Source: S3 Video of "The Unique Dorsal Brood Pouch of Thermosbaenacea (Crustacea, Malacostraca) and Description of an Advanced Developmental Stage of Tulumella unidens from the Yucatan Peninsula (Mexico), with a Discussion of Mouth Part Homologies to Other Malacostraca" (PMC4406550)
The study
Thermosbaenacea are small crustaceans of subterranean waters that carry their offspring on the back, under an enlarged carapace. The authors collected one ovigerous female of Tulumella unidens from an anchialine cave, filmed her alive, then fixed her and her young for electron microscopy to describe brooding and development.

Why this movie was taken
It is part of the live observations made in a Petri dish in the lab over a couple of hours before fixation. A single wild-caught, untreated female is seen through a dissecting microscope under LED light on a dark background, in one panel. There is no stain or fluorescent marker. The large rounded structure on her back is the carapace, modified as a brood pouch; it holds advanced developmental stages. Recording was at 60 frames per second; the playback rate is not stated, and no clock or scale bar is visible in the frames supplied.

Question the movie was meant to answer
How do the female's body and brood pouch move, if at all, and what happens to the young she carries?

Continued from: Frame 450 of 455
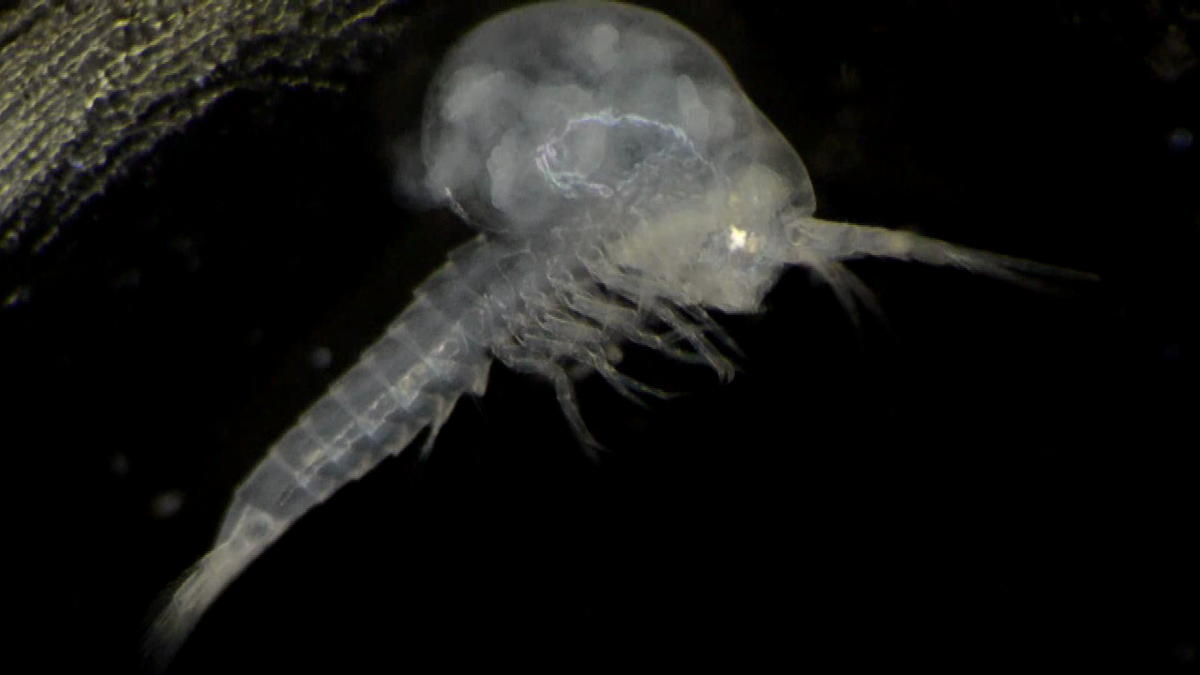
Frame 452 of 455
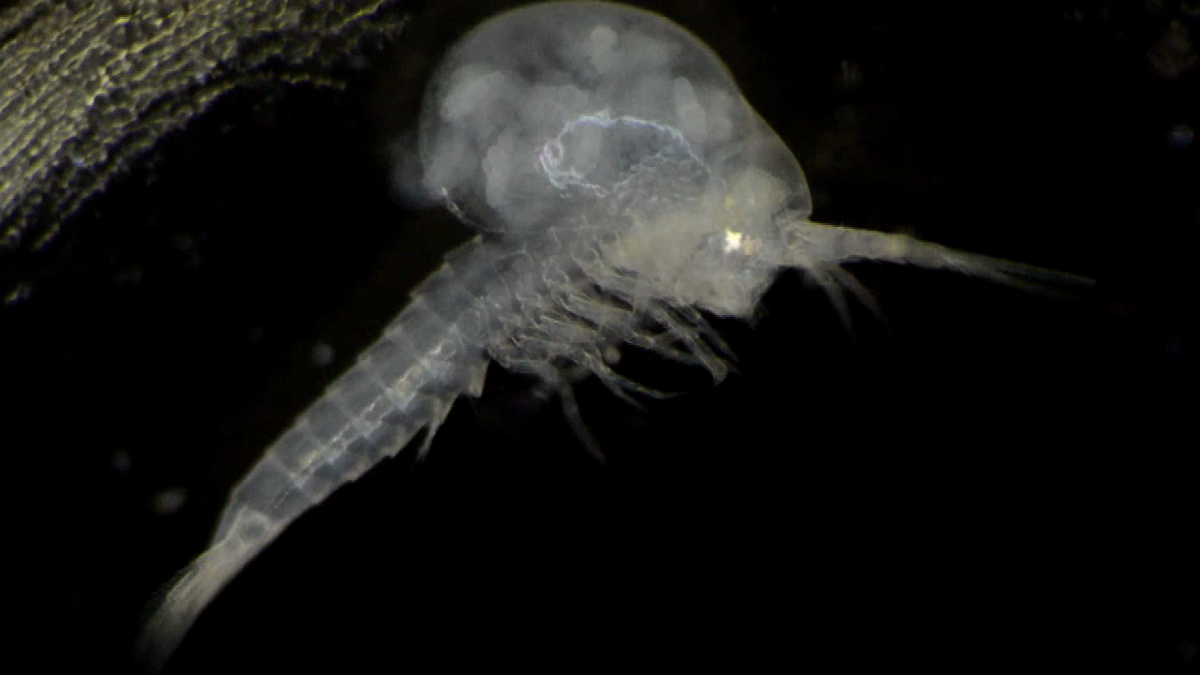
The female slips slightly tailward while her antennules stay extended, interrupting the mostly downward drift that followed the last stroke. The shift comes mainly between frames 451 and 452: head, pouch and pleon move back together, while nearby particles barely move and do so the other way, so this is her own displacement rather than the view's. It resembles the start of the earlier retreat, again with no antennular sweep to recoil from.

Her pleon keeps its angle to the trunk, which argues against abdominal flexion as the driver. A rear thoracic leg blurs, and its tip nearly holds its place as the trunk backs away, so the leg swings slightly forward relative to her body. A gentle push could do this, but passive lag or a small water current would look the same.

The pouch's internal loop stays open and the young keep their places. The juvenile at the rear margin travels with it, its pleon folded, and no young leaves.

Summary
The female carries several young beneath a thin, transparent carapace dome rooted at the front of her thorax, leaving her limbs and pleon free to move. The 453 pictures, followed by two black frames, span about 7.6 s if they run at the recorded 60 per second. Her antennules do the fastest work: they sweep beneath the mouthparts near frames 31, 58–63 (both in turn), 85, 92, 101, 145, 192–198, 302, 331, 365–369 and 393, often with the head rising, and rest between. At 393 both go down together and she lunges up and forward; their flagella then stay bowed back to the mouth until about 401, and she sinks by 450. She also retreats tailward in small steps (235–240, 333–350, 452) and flexes and extends her pleon gently (240, 295, 371–385). By the end she hangs much more steeply than at the start. Rear thoracic legs swing singly or in turn (200–204, 262–268, 334–347, 375–380), but no sustained swimming rhythm appears. One juvenile, probably lying partly outside the rear margin, unrolls its pleon (276–305) and folds it again by 341.

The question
The movie answers this partly. The body clearly moves: antennular strokes, pitching (341–350) and pleon bending (240, 371–385). The pouch moves with the trunk and largely keeps its dome. Its internal loop opens, folds and crumples (139, 258–277, 305, 393), but without regular rhythm and often with body movement, so active pumping is not shown. Most young stay packed inside, with no clear independent movement. The exception is the one at the rear margin: a cloudy lump from frame 1, it stretches a slender, forked-tipped process to roughly 0.4 of the pouch's length (305–308), then draws back to a lump that rides with the pouch to the end. It is not released. One view, changing focus and a short clip cannot exclude small movements of the others or ventilation, or show the young's later fate.

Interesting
The young at the pouch margin moves, most likely by itself. The process resembles the pleon of a newly released juvenile in another film from this study, which coils and straightens, and its tip moves against the background. I am fairly confident that it is a juvenile's pleon, less sure how far the mother's lunge and retreat helped open and fold it, and unsure whether it was about to leave. Longer filming with focus stacks would show.

The antennules both touch on cleaning and push the body. The flagella stay at the mouth while the limb bases swing forward (102–106, 193–194, 396–401), which favours grooming, and the downswings lift her head (302, 331, 366, 393). Contact was never resolved, and propulsion may be only a by-product. High-speed side and ventral views with tracer particles could separate the two.

The internal loop is pliable. It could be a carapace margin, a membrane or part of a ventilating epipod, and most changes coincide with body movement; the fold at 258 is an exception. Filming a gently restrained female with dye in the water, then sectioning the pouch, would test this.

